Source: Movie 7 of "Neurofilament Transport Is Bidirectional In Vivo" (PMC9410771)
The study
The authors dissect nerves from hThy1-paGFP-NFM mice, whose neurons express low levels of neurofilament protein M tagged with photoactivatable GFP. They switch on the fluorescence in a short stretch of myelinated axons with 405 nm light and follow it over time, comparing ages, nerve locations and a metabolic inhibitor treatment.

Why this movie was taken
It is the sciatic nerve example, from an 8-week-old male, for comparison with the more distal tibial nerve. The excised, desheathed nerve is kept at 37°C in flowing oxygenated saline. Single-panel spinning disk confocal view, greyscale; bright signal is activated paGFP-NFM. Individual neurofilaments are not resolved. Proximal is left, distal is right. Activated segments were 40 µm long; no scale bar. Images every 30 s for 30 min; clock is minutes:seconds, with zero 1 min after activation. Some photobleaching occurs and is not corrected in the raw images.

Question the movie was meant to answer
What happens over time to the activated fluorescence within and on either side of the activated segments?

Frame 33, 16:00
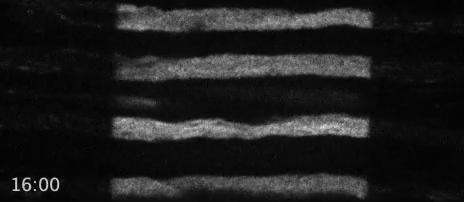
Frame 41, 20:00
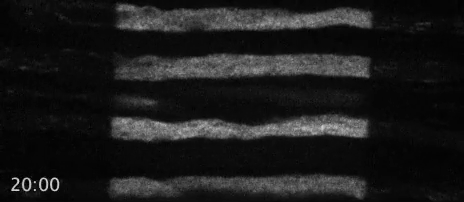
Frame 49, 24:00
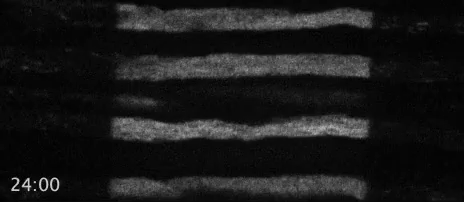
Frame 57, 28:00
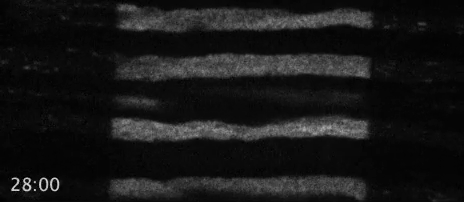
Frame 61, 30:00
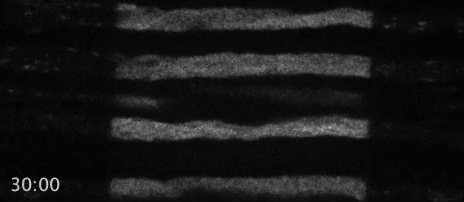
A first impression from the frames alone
Fixed flank streaks brighten and break into rounded spots while the tag fades. Frames: faint elongated streaks present from the start become brighter from about 16:00 and are shorter, rounder spots by 24:00 to 30:00, without moving. The distal group beside the first axon resolves into short, closely stacked bars. Inference: mitochondria that fragment or round up and gain flavin autofluorescence are the leading explanation. Light-driven flavin oxidation from repeated imaging is an alternative that needs no energy failure. Organelles in the Schwann cell are also possible, because some early streaks look oblique or curved and not strictly in line with the axoplasm.

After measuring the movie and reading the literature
Starved nerve mitochondria shrink into bright dots
In one movie, faint threads beside the marked nerve segments brighten and mostly shorten into dots over half an hour; they are probably mitochondria reacting to blocked sugar breakdown, because the file shows the same axons that the paper's own figure labels as inhibitor-treated, not the untreated sciatic nerve named in the caption.

Nerves fluoresce faintly without any added tag, partly because mitochondria contain flavins. In this movie faint threads lie on both sides of the activated axon segments from the first frame, and by 30 minutes many are bright dots. The change is real: of 8 separate features measured, 6 gained at least 1.8-fold in peak intensity while the activated segments fell from 138 to 74. Dark gaps did not brighten and drift was small.

The shape change is less uniform. Between 17 and 29 min, 7 of 8 features became rounder and 6 of 8 became shorter. From the first minute, however, aspect ratio fell in only 4 of 8, since many features were faint early. The 15 strongest blobs show little net change from frame 5 to 57. Summed signal rose 42-79% in 5 of 8, stayed level in 2 and fell in 1, so both brightening and compaction occur. One row resolves into beads; the distal pair draws together instead.

The decisive point is what the movie shows. The caption says untreated sciatic nerve. By eye, the field is that of Figure 3C, labelled glycolytic inhibitors, with the same notched top axon, short stub, wavy third axon and flank dots. The sciatic example in Figure 7B matches file s06. Behaviour agrees: edges stay sharp here (3 to 5 px) but blur to 22-34 px in 5 of 5 other movies, as the paper reports for inhibited versus active transport. I cannot say where the mismatch arose.

This supplies the energy stress the first reader suspected. Faint streaks appear before activation, so they do not depend on the activated tag. By eye, 0 of 5 other movies shows the conversion. That is weak evidence on cause: there is one inhibited movie, display scaling differs, and the automatic shape score also fell in s03 and s06. Light damage may contribute.

The same laboratory's 2023 paper already names the phenomenon: structures appearing in its inhibitor movie are mitochondria with enhanced flavin autofluorescence under metabolic stress. The source pictures it in Figure 3C, and the passages I read do not mention it. What remains is a small detail of shape and timing. Mitochondrial identity, flavin and axonal location are untested here; the oblique, non-brightening streak may be in a Schwann cell.

Practical value: anyone using this file as an untreated sciatic example should check it against Figure 3C first.

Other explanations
1. Light-driven flavin oxidation or phototoxicity as sole cause: about 10%, and a likely contributor. For: 61 exposures. Against: 5 of 5 other movies with the same stated interval and length lack a clear change. Per-movie exposure and display scaling are unknown, and stressed mitochondria may be more light-sensitive, so it is not excluded.
2. Recovery of autofluorescence after the 488 nm pre-bleach (200 s, 25% power): about 5%. Could add slow brightening; does not predict shortening and should occur in the other movies.
3. Schwann-cell organelles: about 25-30% for the oblique/curved streak and streaks at axon edges. No membrane marker. The oblique streak is also the one that did not brighten.
4. Focus change bringing organelles into the plane: about 7%. Segment edges stay sharp and drift is small, but sub-micron z shift is untested and some features are faint until late.
5. Transported neurofilaments: under 3%. Faint streaks predate activation and the segment edges do not spread.
6. Compression, gain or bleaching artefact: under 2%. Dark gaps do not rise; change is local.

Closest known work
PMC10035772 (opened by passage): same laboratory, mice and inhibitors, 30-min imaging. Its Movie 2 legend says the autofluorescent structures that appear are mitochondria with enhanced flavin autofluorescence under metabolic stress. Same: condition, structures, brightening. Differs: nerves were held 30 min in inhibitor before imaging, 5-um windows, and the passages read do not describe shortening or splitting into dots. What is left as new: only shape and timing details.
PMC9410771 (source, opened): pictures it in Fig. 3C without comment.
Not opened, abstracts only: PMC3642144 (mitochondrial dynamics after oxygen-glucose deprivation), PMC4913268 (shorter mitochondria in injured motor axons), PMC6160719 (mitochondrial damage in peripheral axons, including laser phototoxicity). Leads, not tests.

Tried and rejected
Whole-flank contrast rises in most movies because tag spreads: not specific. Automated blob shape: little net change from frame 5 to 57 here and falls in s03 and s06 too, so it does not establish specificity. My earlier reading that summed signal rises only 0-50% and that compaction explains most brightening is withdrawn: over all 8 features it runs from -23% to +79%. Untreated sciatic nerve failing spontaneously: rejected after matching to Fig. 3C. Pixel registration to figures was impossible (not in the sandbox), so that match is visual.

